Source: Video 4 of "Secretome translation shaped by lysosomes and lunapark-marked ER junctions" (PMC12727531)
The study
The authors image single mRNAs encoding secretory and membrane proteins in live cultured human cells, to ask where and when they are translated on the endoplasmic reticulum (ER).

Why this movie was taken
It is an example of a reporter mRNA classed as SunTag-positive, in untreated cells. The cells are U-2 OS, stably expressing a doxycycline-inducible reporter, cytERM-SunTag, which encodes an ER-targeting transmembrane segment fused to GCN4 repeats, with MS2 stem loops in the mRNA. Magenta is MCP-HaloTag with a dye, which binds the MS2 loops and marks the mRNA. Green is scFv-sfGFP, which binds the GCN4 repeats and marks SunTag peptide, including peptide still being made. Where both signals overlap the spot looks white, and such an mRNA is scored as translating. The ER is not shown in this movie. The caption does not identify the large bright structure at the right edge. Single panel; the printed clock runs from 0.0 to 33.0 s over 34 frames, about 1 s apart. Scale bar 1 µm.

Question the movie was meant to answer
How does an mRNA carrying SunTag signal move over tens of seconds, and do its two signals stay together?

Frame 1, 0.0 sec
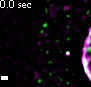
In this living U-2 OS cell, one reporter mRNA is carrying SunTag peptide, most simply because several ribosomes are translating it. A single compact spot holds both strong MCP signal, marking the MS2 loops, and strong scFv signal, marking GCN4 repeats. From other work, when a transmembrane segment emerges from a ribosome, the signal recognition particle usually delivers the complex to an ER translocon. Nascent chains then tether the mRNA to the membrane, while the cytosolic GCN4 repeats remain open to scFv binding. The movie asks whether peptide and mRNA travel as one unit, and how freely; with the ER not shown, attachment can only be inferred from motion.

The two signals overlap with a slight offset of roughly 0.1 µm, which could reflect the physical extent of the polysome, but also channel registration or movement between exposures. Many dimmer scFv spots lack a clear MCP partner and are probably finished SunTag proteins released from their ribosomes. The faint, diffuse MCP patches are harder to assign: out-of-focus mRNA, free coat protein or background. The large structure about 2 µm from the mRNA may be the nuclear edge, though nothing here identifies it. One frame cannot yet separate a bound complex from chance overlap.

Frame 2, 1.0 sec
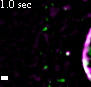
The mRNA and its SunTag peptide stay together and barely move, as expected if the translating complex is tethered. Over this second the MCP and scFv signals remain overlapped and their shared centre shifts by less than about 0.1 µm. A free mRNA in cytosol, going by other work, would often travel several hundred nanometres in that time. Anchoring to the ER through nascent chains is the likely reason, but a large polysome, crowding or one short step by chance could also explain it.

The small offset between the signals has reversed direction, so a fixed channel misregistration cannot be its main cause, contrary to one option I gave earlier. Jiggling between exposures, rearrangement of the polysome or localisation noise remain possible.

Most dimmer scFv spots have changed position or vanished and cannot be matched one to one. This fits released SunTag proteins diffusing quickly, probably within the ER membrane, and passing in and out of focus.

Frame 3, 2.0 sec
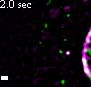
The mRNA and its nascent SunTag peptide remain one nearly stationary unit, which strengthens the case for tethering. Their shared centre moves only about 0.06 µm, close to what localisation error could produce, and the MCP and scFv signals are now almost concentric. The earlier offset has therefore come and gone, which favours jiggling or noise over a lasting separation of mRNA and peptide within the polysome. The scFv signal, however, is smaller than a second ago and appears little more than half its strength at 0 s, while MCP is strong.

A brighter scFv spot now lies about 1 µm from the mRNA, near where a dim one was a second ago. It could be the same SunTag protein coming into focus or a different one arriving. Because the dim spot was already separate before, nothing shows that the brighter one was just released from this mRNA, although its own scFv has slipped.

Most other scFv spots again cannot be matched between frames, as expected of mobile finished proteins. The mRNA's stillness beside them suggests its restraint is not shared by everything nearby, though ER anchoring remains an inference.

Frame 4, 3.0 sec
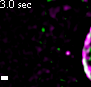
The mRNA stays in place while the SunTag signal on it weakens. Its centre moves by no more than about 0.05 µm, so restraint now spans three seconds, longer than one chance short step would explain. The MCP signal stays strong and scFv still sits at its centre, but the scFv share has clearly fallen. Ribosomes finishing and releasing full-length chains could cause this, since each carries off its whole set of GCN4 repeats. One dimmer frame does not show release, however: noise, or a small focus change masked by a near-saturated MCP signal, would look similar. A lasting drop would favour release; a rebound would favour fluctuation.

The neighbouring scFv spot, if it is the same protein, has moved about 0.5 µm, and farther from the mRNA. It was already separate before the dimming, so it is not the lost signal. One dim scFv spot farther off reappears almost in place, so some SunTag proteins may be slow or confined too.

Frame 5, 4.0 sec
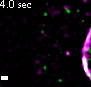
The mRNA remains held in place and keeps its SunTag peptide, with no sign of continuing loss. Its centre shifts by about 0.05 µm or less, and scFv stays at the middle of the MCP signal. The scFv neither falls clearly further nor returns to its earlier strength, so the dimming at 3 s could be release of one or more finished chains while others are still being made. The MCP signal now looks slightly weaker and less round, however, so a small focus change is still a live alternative.

An elongated scFv signal has appeared against an MCP patch that was there, without obvious scFv, a second ago. A SunTag protein moving during the exposure and passing by chance is the likeliest reading; a second translating mRNA would have to keep both signals together.

Elsewhere most scFv spots have again been replaced, though one may have moved only about 0.3 µm, so mobility among released proteins probably varies.

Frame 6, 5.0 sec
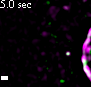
The mRNA is still held in place, and its SunTag signal has rebounded, so the dimming at 3 to 4 s was probably not the lasting release of finished chains that I had suggested. The scFv signal now matches or exceeds the MCP signal at the spot's core, while the shared centre has shifted by less than 0.1 µm.

New synthesis is unlikely to explain the rise. At elongation rates reported for human cells, about 2 to 6 amino acids per second [PMC13090027], each ribosome would add less than one GCN4 repeat in this time. Movement of the whole polysome in depth also fits poorly, because scFv rises several-fold while MCP strength hardly changes, although its outline becomes rounder. A change seen only by scFv, such as noise, movement of the complex between the two exposures, or a released SunTag protein briefly overlapping the mRNA, is likelier.

The elongated scFv signal has left the other MCP patch, which has hardly moved, favouring a passing protein. Faint scFv remains there, however, so weak translation is not excluded. One bright scFv spot has probably moved only about 0.3 µm.

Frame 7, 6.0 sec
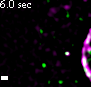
The mRNA stays held in place and keeps its SunTag peptide, while the peptide appears to flex or shift slightly relative to the MS2 loops. The MCP centre moves by only about 0.05 to 0.1 µm, but the scFv signal now extends roughly 0.1 µm past it, on the side away from the large structure. This resembles the first, short-lived offset, so polysome jiggling, movement between exposures or noise remains likelier than peptide separating from the mRNA. A released SunTag protein brushing past could also add signal on that side.

The scFv recovery has held for a second frame, and MCP now also looks strong at the core, further weakening the case for chain release at 3 s.

The other MCP patch remains nearly in place but has lost its faint scFv, which favours a passing protein over translation there. Among the free scFv spots, one has probably moved about 0.25 µm, while another appears where no comparable spot lay before, again suggesting mixed mobility.

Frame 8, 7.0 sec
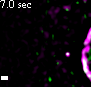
The mRNA remains held in place with its SunTag peptide, and the peptide that seemed to extend to one side is centred over the MS2 loops again. The MCP centre moves about 0.1 µm, still a small step, and scFv lies within roughly 0.05 to 0.1 µm of it. The offset at 6 s therefore lasted only one frame, which supports jiggling, noise or a passing SunTag protein over any lasting separation. The scFv signal has fallen by about half, less deeply than at 3 s; since that dip reversed, this one is probably fluctuation rather than chain release. MCP does not dim with it, so a change in depth of the whole complex fits poorly unless saturation of MCP hides it.

An MCP patch farther away, free of scFv a second ago, now has scFv at its edge, perhaps from a spot that lay about 0.75 µm off. A fainter patch also gains an scFv spot. Such brief overlaps are probably chance encounters, so persistence over eight frames is what distinguishes this mRNA. The bright free scFv spots cannot be matched with confidence, consistent with mobile released proteins.

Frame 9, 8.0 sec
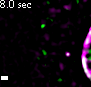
The mRNA and its SunTag peptide remain a single, nearly stationary unit, so whatever holds the polysome is still in place after eight seconds. Their shared centre moves only about 0.05 µm, within likely localisation error. The scFv core still lies inside the MCP signal, but MCP now extends slightly past it on the side away from the large structure, whereas a second ago it extended along a different side. This changing offset again favours jiggling or noise over a fixed separation of peptide and MS2 loops. The scFv core looks a little smaller, too slight a change to call chain release.

The two chance overlaps suggested at 7 s have not lasted: scFv is nearly gone from the edge of the more distant MCP patch and absent from the fainter one. That supports passing SunTag proteins rather than translation there. Two bright free scFv spots appear where no comparable spots lay before, consistent with released proteins moving laterally or into focus.

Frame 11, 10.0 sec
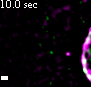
The mRNA stays in place with its SunTag peptide for the full ten seconds, while the amount of scFv seen on it falls to its weakest yet. The shared centre moves only about 0.05 µm over these two seconds. The scFv signal at 9 s is nearly concentric with MCP and about as strong as at 8 s, well below its starting level; at 10 s it drops to roughly a tenth of that level. MCP weakens only slightly, so movement of the whole complex in depth cannot easily explain the loss. Release of several finished chains, or a fluctuation in scFv alone as at 3 to 4 s, remains possible; only a lasting drop would favour release.

One bright free scFv spot, probably a single finished SunTag protein or a small cluster, moves only about 0.1 µm between 8 and 9 s, almost as little as the mRNA. By 10 s only a very dim spot lies near that place, so the protein has probably moved away or left focus. A stationary second is thus not unique to a translating mRNA; its sustained restraint is the stronger evidence for anchoring. Other free spots again turn over within a second.

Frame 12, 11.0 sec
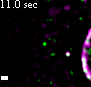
The mRNA stays in place with its SunTag peptide, and the peptide signal that nearly vanished at 10 s has returned in full, so that dip was not lasting release of finished chains. The shared centre moves only about 0.03 µm, while scFv rises roughly ninefold to match MCP at the core. One second is too short for ribosomes to synthesise that much new GCN4 sequence. MCP brightens only modestly, so a change in depth of the whole complex can account for little of it; a fluctuation confined to scFv is likelier, its cause unknown. Several free scFv spots also look brighter now, so a shift in focus shared by the scFv field may contribute.

A dim scFv spot now lies about 0.8 µm from the mRNA. It is probably a passing SunTag protein; the rise in the mRNA's own scFv gives no support for a chain just leaving it.

The brightest free scFv spot of a second ago has probably moved about 0.35 µm and looks elongated, as if moving during the exposure, whereas another has probably moved only 0.1 µm. Finished proteins therefore still seem to vary in mobility, and the mRNA is steadier than most.

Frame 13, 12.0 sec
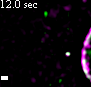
The mRNA stays held in place with its SunTag peptide, and the peptide signal holds its recovered strength for a second frame. Their shared centre moves by no more than about 0.03 µm, but the small offset has flipped: scFv now reaches slightly past MCP on the side toward the large structure, leaving MCP exposed on the opposite side. Another reversal supports jiggling or noise. The dim scFv spot that lay about 0.8 µm away on roughly that side is gone, so a passing SunTag protein may add some signal, though nothing shows it joining the mRNA.

Most free scFv spots have vanished or dimmed while the mRNA's scFv stays strong, which weakens my suggestion at 11 s that a field-wide focus shift contributed. One dim spot has probably moved only 0.3 µm; a bright one has no clear predecessor. A distant MCP patch without scFv also stays put, so stillness alone does not prove translation.

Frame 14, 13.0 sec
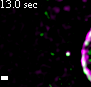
The mRNA and its SunTag peptide stay in place as one unit, now for 13 seconds, with the peptide signal strong for a third frame. Their shared centre moves only about 0.05 µm, but scFv has swung to the opposite side of MCP, leaving MCP exposed where scFv reached a second ago. Such a quick reversal is hard to explain as peptide leaving the mRNA. Along the large structure, scFv also appears displaced in roughly the same direction in places, so slight movement between the two exposures may contribute as much as flexing of the polysome.

Among the free scFv spots, the bright one has probably stayed within 0.1 µm but now trails a thin extension about 0.7 µm long. This could be a SunTag protein moving during the exposure, or a second protein alongside. Another spot brightens almost in place, probably by coming into focus, again suggesting that some released proteins pause.

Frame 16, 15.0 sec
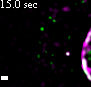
The mRNA and its nascent SunTag peptide stay in place as one unit, with the shared centre moving only about 0.05 µm through 15 s. The scFv offset changes twice: at 14 s it points toward the large structure, nearly opposite to 13 s, and at 15 s scFv is almost concentric with MCP. At 14 s scFv along part of the large structure still lies on the outer side, so movement of the whole field between exposures, which I favoured at 13 s, does not explain the mRNA's reversal well. Local jiggling or noise fits better. The scFv signal is clearly smaller at 15 s, down by about a third, but its core remains strong, so chain release is not supported.

Among free scFv spots, probably finished SunTag proteins, one stays within about 0.2 µm over these two seconds while dimming. Another has probably taken two steps of roughly 0.4 µm in the same direction, possibly along the ER membrane, though two steps cannot establish directed movement.

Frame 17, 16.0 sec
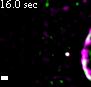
The mRNA stays in place with its SunTag peptide, and the peptide signal strengthens again after its dip at 15 s. Their shared centre moves about 0.1 µm, one of the larger steps recently but still small. The scFv signal now reaches slightly past MCP on the side away from the large structure, after being almost concentric a second ago, so the offset keeps changing without growing. Polysome jiggling or noise remains likelier than separation, and one second is too short for synthesis to explain the rise.

A dim scFv spot lies about 0.9 µm from the mRNA. It is probably a passing SunTag protein, since the mRNA shows no matching loss.

A distant MCP patch stays nearly in place but loses the scFv spot that lay beside it, which favours another chance encounter. One dim free SunTag spot has hardly moved, while the brightest one of a second ago is gone, again fitting mixed mobility.

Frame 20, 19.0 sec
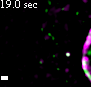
The mRNA remains in place with its SunTag peptide through 19 s, and a brief dimming of both labels reverses. At 17 s the scFv core shrinks and MCP weakens too; both recover strongly by 18 s, while their shared centre stays within about 0.1 µm. Release of finished chains would lower scFv but not MCP, so this joint dip favours a small movement of the polysome in depth, or noise. Several free scFv spots stay bright at 17 s, which argues against a focus shift across the whole field. The scFv signal lies to one side of MCP at 18 s but is nearly concentric at 19 s, again without lasting separation.

A distant MCP patch gains scFv at one edge at 18 s and at another at 19 s, probably from passing SunTag proteins. A compact MCP spot without obvious scFv also stands out at 19 s, about 2.2 µm from the mRNA; it may be an untranslated mRNA coming into focus, but one frame cannot show that.

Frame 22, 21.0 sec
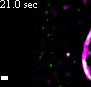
The mRNA and its SunTag peptide remain in place as one unit through 21 s, with the MCP centre staying within about 0.1 µm. The scFv signal reaches past MCP toward the large structure at 20 s, then along a different side at 21 s. This again fits local jiggling or noise rather than separation.

At 20 s most free scFv spots dim or vanish while the mRNA keeps a strong peptide signal, as expected if it carries several nascent chains and the free spots are mobile single proteins. At 21 s its scFv core is smaller. MCP on the mRNA is weaker too, but it has been falling since 18 s, to about 60% of its strength then, and the faint MCP signal across the cytoplasm is now less than half what it was at the start. Gradual bleaching of the MCP dye probably contributes, so the two declines need not share a cause. A new scFv spot lies about 1.3 µm away, but nothing links it to this mRNA.

The compact MCP spot seen at 19 s does not persist in place. Dimmer patches about 1 µm away could be the same molecule, which would make it a more mobile, untethered mRNA, but the match is uncertain.

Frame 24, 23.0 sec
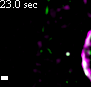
The mRNA remains in place with its SunTag peptide through 23 s, and the smaller peptide signal at 21 s proves temporary. The scFv signal is still reduced and slightly elongated at 22 s, then by 23 s is strong, round and almost concentric with MCP. Their shared centre stays within about 0.1 µm. Recovery within a second is again too fast for synthesis. MCP becomes rounder but does not regain its earlier strength, staying near 60% of what it was at 18 s, so the scFv rebound is not a return of the whole complex into focus. Its scFv fluctuates by itself over a lasting loss of MCP, most simply dye bleaching.

At 22 s a faint MCP tail reaches about 0.6 µm from the mRNA's centre toward the large structure. It lacks obvious scFv and is gone a second later. Part of the mRNA might have swung out during the exposure, but a passing MCP-labelled molecule or background is equally possible.

Two free SunTag spots lie about 0.8 µm apart at 22 s, probably after one barely moved and the other moved 0.3 µm. At 23 s one bright, elongated signal lies nearby, which could be two close proteins or one moving during the exposure.

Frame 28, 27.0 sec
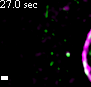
The mRNA stays in place with its SunTag peptide through 27 s, and another brief scFv dip reverses while its MCP signal goes on fading. At 25 s both scFv and MCP weaken; by 26 s scFv is strong again, but MCP is not, and at 27 s it is still only about half its strength over the first 20 s. The MCP haze across the cytoplasm has faded as well, so bleaching of the MCP dye is the simplest reason for that part. The scFv dip is too brief for chain release and resynthesis and is probably noise or local fluctuation. The shared centre stays within about 0.1 µm. By 27 s scFv outweighs MCP and sits about 0.15 µm to one side, along the edge of the large structure, a different direction from 24 s. The loss of MCP explains the changed balance without new synthesis; jiggling, noise or an overlapping free protein could explain the offset.

The distant MCP patch has scFv on it or at its edge at 25, 26 and 27 s. Such repetition weakens my chance-encounter reading somewhat, so weak translation there remains possible, although the scFv changes sides.

More free SunTag spots appear at 27 s than a second earlier, and most cannot be matched, as expected for mobile finished proteins.

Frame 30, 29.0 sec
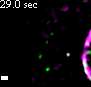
The mRNA stays in place with its SunTag peptide through 29 s, and the sideways offset at 27 s shrinks but does not reverse. The shared centre stays within about 0.1 µm. At 28 s scFv is strong and lies about 0.08 µm to the same side of MCP; by 29 s scFv is smaller, with a sliver of MCP exposed away from the large structure. MCP does not dim further at 29 s, so this loss again belongs to scFv alone, and noise or release of a chain cannot be told apart in one frame. scFv outweighs MCP in all three frames mainly because MCP has fallen to less than half its early strength, as it has across the cytoplasm, which favours bleaching of the MCP dye. The scFv at 28 s is no clearly stronger than at 11 to 14 s, so growth of nascent chains need not be invoked.

The distant MCP patch loses its scFv at 28 s and has only a trace nearby at 29 s, which weakens the case for translation raised at 27 s.

One free SunTag spot moves only about 0.15 µm by 28 s, then vanishes. A very bright one without MCP appears at 29 s with no clear predecessor, probably a finished protein or small cluster entering focus.

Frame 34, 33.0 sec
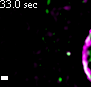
The mRNA ends the movie as it began, nearly stationary and carrying SunTag peptide, moving less than about 0.2 µm over these four seconds. At 30 s scFv swells and outweighs MCP, then shrinks at 31 s as MCP rises slightly, so a passing SunTag protein or noise is likelier than synthesis or movement of the whole complex in depth. By 32 to 33 s MCP has partly recovered from its lowest point at 30 s, yet it stays near half its early strength. Bleaching of the MCP dye, which I offered at 29 s, therefore still explains most of the changed balance, with fluctuation on top. scFv has now sat about 0.07 to 0.13 µm to roughly the same side of MCP since 27 s. This offset does not grow, but its steadiness fits jiggling less well; a drift in channel alignment or an extended polysome could hold it.

At 31 s most free SunTag spots are dim or gone while the mRNA keeps its signal. The distant MCP patch carries scFv at 30 s but not at 32 or 33 s, favouring chance overlap.

Together, 33 s of shared residence at one spot strongly supports nascent peptide on this mRNA. ER anchoring is the likely restraint, but without an ER marker or ribosome-release test it remains inferred.

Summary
A reporter mRNA on several ribosomes would carry GCN4 repeats on its growing chains, which scFv binds while MCP marks the MS2 loops. From other work, an emerging transmembrane segment brings such a complex to the ER, where nascent chains help hold it. Here one mRNA kept SunTag signal in all 34 frames. It moved about 0.08 µm (root mean square) between frames, much of it likely localisation error, and ended about 0.13 µm from its start, so it was restrained and probably tethered. Its scFv fluctuated strongly: it fell to about a sixth of its starting strength by 3 to 4 s and a tenth by 10 s, then recovered within a second, too quickly for synthesis. MCP hardly changed then, so movement of the whole complex in depth is a poor explanation. Only at 17 s did both labels dip and recover together. After about 18 s MCP declined to roughly half, along with the MCP haze across the cytoplasm, most simply dye bleaching; scFv showed no such decline. Offsets between the labels, up to about 0.13 µm, changed direction until about 26 s and then kept to one side without growing. Most free scFv spots, probably finished SunTag proteins, moved or disappeared within a second or two, though some paused.

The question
This SunTag-positive mRNA is nearly stationary over 33 s, and its MCP and scFv signals stay together. The movie answers both points clearly for this one molecule. Comparable places in the nearby cytoplasm held an scFv spot in only about 3% of frames, so chance overlap cannot explain it. In the companion movie of SunTag-negative mRNAs, one that could be followed for about 3 s moved roughly 0.7 µm in a typical second. Because this mRNA moves so little, the movie tests staying together better than travelling together. It answers the biology behind this only partly. It does not show ER attachment, because the ER is not shown, nor ongoing elongation: stalled ribosomes holding nascent chains could look the same. One mRNA also cannot represent the population.

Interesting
First, two MCP patches far from the mRNA stay almost in place from 0 to 33 s; the more compact one carries scFv only intermittently and is about as still as the mRNA. They could be untranslated mRNA held at the ER or elsewhere, or dye in a slow organelle. I am sure they persist, but not what they are. Cells lacking MS2 loops, FISH for the reporter and an ER marker would test this.

Second, free SunTag proteins seem to vary in mobility: some pause within 0.1 to 0.2 µm while others are lost within a second. This could mean ER subdomains, clustering or depth changes. Confidence is moderate, because identities are uncertain at 1 s intervals. Faster sparse tracking with an ER marker would help.

Third, the scFv on the mRNA nearly vanishes at 3 to 4 and 10 s and returns within a second while MCP stays strong. I am confident of the dips but not their cause: detection noise exaggerated by display contrast, movement between exposures, or nascent chains moving relative to the MS2 loops. Rapid volumetric, simultaneous two-colour imaging of raw intensities, beside a fixed scFv-bound control, could separate these.

